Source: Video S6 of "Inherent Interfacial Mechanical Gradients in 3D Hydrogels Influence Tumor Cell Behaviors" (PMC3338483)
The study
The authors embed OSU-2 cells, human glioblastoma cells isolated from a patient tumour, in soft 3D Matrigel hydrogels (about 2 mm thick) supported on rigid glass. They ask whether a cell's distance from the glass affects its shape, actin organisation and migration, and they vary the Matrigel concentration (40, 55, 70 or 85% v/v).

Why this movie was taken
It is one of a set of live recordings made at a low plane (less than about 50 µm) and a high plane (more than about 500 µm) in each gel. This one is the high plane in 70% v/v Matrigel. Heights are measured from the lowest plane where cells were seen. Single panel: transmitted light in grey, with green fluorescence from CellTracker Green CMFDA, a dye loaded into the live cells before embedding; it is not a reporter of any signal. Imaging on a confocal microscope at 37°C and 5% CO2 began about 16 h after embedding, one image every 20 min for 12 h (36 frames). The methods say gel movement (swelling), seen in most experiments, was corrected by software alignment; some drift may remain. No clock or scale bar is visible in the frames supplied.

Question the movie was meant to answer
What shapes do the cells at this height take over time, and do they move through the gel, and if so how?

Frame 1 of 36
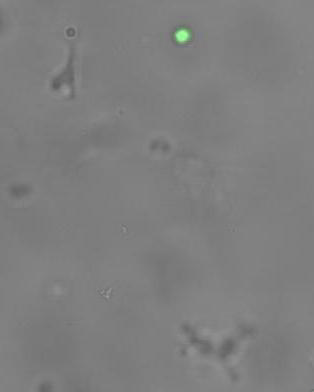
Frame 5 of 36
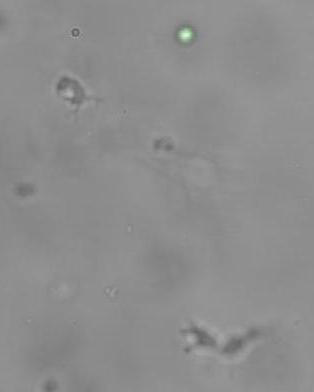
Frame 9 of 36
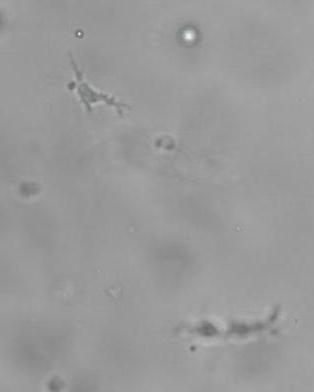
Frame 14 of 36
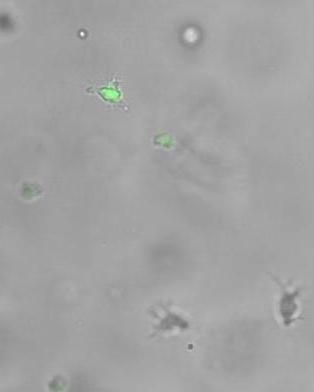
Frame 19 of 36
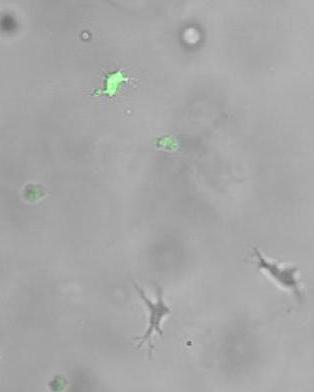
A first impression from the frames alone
Arm tips coincide with, or point at, discrete specks already present in the gel. Seen: in frames 1 to 3 the tapered cell's long process ends just below the sharp gel particle, and an arm regrows toward it in frames 6 to 9. A tiny speck ahead of the cell is visible in frames 1 to 7 before any arm gets there. The flank arm reaches that spot by about frame 9, its tip stays there while the body is drawn forward (frames 10 to 13), and when the arm withdraws by frame 14 a speck is still there. The left cell of the pair also begins the movie beside a persistent dot. Inference: inclusions or matrix clumps could be preferred anchors in a soft gel, so local heterogeneity, not only height, could set where traction holds. Neither particle nor speck clearly recoils on release, so force on them is not shown. Coincidence and differences in depth remain strong alternatives with so few cases.

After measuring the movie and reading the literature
One speck shifts while a cell arm holds
In one movie of tumour cells in soft gel, one speck at the tip of a cell's arm moved about 3 to 4 pixels toward the cell and went back over about an hour after the arm let go, which suggests the arm was pulling the gel, but cells did not meet specks more often than chance would give.

The first reader suggested that glioblastoma arms in soft gel end on specks already there, and that specks might be favoured anchors. Of three named objects, one holds. A speck lies ahead of the tapered cell from frame 1; an arm reaches it, stays through frame 13 and withdraws. The sharp particle and the dot are approached but not touched.

The anchor idea did not pass its test. Two of about seven in-focus inclusions are met. Random positions drifting with the gel are met 14% of the time, so one in seven is expected and two or more occur with probability 0.27. Other arms of the same cell last for hours in featureless gel. Seven objects cannot rule out a weak preference.

What the reader did not see is a return. Against smooth drift, the speck moves about (-2.9, -3.3) pixels toward the cell by frame 13 and is nearly back by frame 17, starting as the arm lets go. This is its largest excursion in the movie, 2.6 pixels in a three-frame average, against at most 1.8 for four other objects at any time. A second speck shifts about 11 pixels toward a departing cell relative to the dot and regains 7-8, though it was hidden for three frames and its identity is inferred. In the 85% high-plane movie an untouched speck moves toward a cell and back as an arm shortens.

Three measurements count against traction. A piece of debris beyond the speck moves almost as far in the same frames, although it also wanders 2.2-2.5 pixels at other times. An object beyond the cell in the 85% movie shifts the same way as the speck. In the low-plane movie, two specks share a jump of 2.6-2.8 pixels, so alignment errors of that size exist; there, a speck passed at 5 pixels shows no relative excursion. Displacement and timing are therefore seen; the pull, the shared depth and the cause are inferred, from one to two events in one movie. I put arm traction at about 0.65.

The paper reports none of this. Its text treats gel motion as swelling, and Figs 4-7 and S5 show shape, actin and speed only. Traction and release in 3D gels are well known from bead tracking (PMC3316584) and stretch-and-recoil migration (PMC6414652). What is left is a modest new example in Matrigel. Beads, z-stacks and a myosin inhibitor would settle it.

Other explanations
1. Specks as preferred anchors (about 0.05). For: 2 of about 7 in-focus objects are met, and the arm on A lasts about frames 4-13. Against: of 20,000 random positions drifting with the gel, 14% come within 3 px of a cell pixel (39% of those starting within 60 px of a cell), so about 1 of 7 is expected and 2 or more has probability 0.27. Other arms persist in featureless gel (upper arm in frames 6-12, lower about 5-9). Caveats: seven objects are too few to exclude a weak preference, and the test counts cell bodies as well as tips.
2. Local gel flow, swelling or alignment error (about 0.25). For: debris C, uneven drift over the field, frame jitter of about 1 px, and a shared 2.6-2.8 px jump in another movie. Against: the particle, left debris and dot do not share A's excursion, and its timing and direction fit the arm.
3. Overlap of the arm's image with the speck (about 0.05). For: frames 10-13 overlap. Against: in frames 14-15, clear of the arm, A is still displaced and moving back.
Separate caveat, not exclusive: tip and speck could be at different depths (about 0.15); gel between them could still carry a pull.

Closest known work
PMC3316584 (opened by passages) is nearest: carcinoma cells in 3D collagen, with embedded beads showing tension rising and relaxing over time. Same: markers in the gel report traction and release. Differs: collagen, calibrated 3D bead fields, not glioma in Matrigel.
PMC6414652 (opened by passages): cells stretch fibre matrices, then adhesion failure gives sudden recoil and fast forward movement. Differs: synthetic fibres; here the return takes about 1 h.
PMC4643399 (opened by passages): local collagen fibril stiffness sets adhesion lifetime; pliable gels promote adhesion retraction. Nearest to the anchor idea, but about fibrils, not inclusions.
PMC6964905 (opened by passages): lung carcinoma traction in collagen-Matrigel by drug relaxation.
PMC6946139 (not opened; seen only in searches): endothelial protrusions and matrix displacement.
Left as new: only a slow speck return beside a glioblastoma arm in soft Matrigel, 1-2 events. Searches for inclusions as anchors found no direct match.

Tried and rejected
Tip on the sharp particle: no contact. Dot as anchor: no contact, no release jump. Specks met more than chance: no, p 0.27. Low-plane speck passed at 5 px: no relative excursion above 1.2 px. Background patch correlation: unusable, vectors pinned at the search limit on blurred moving texture. First mask run gave no output, rerun in 27; its out-of-focus blobs were removed for a check. Speck B at frame 16 jumped onto the cell and is not used. The 55% ring was too faint after frame 10 and the ball track jittered. A's sliding-window values of 1.3-1.8 px at frames 7-9 partly reflect its tracking gap. Pixel size is not given; Fig 6B suggests about 0.76 µm per px for the 40% movie, not assumed here.

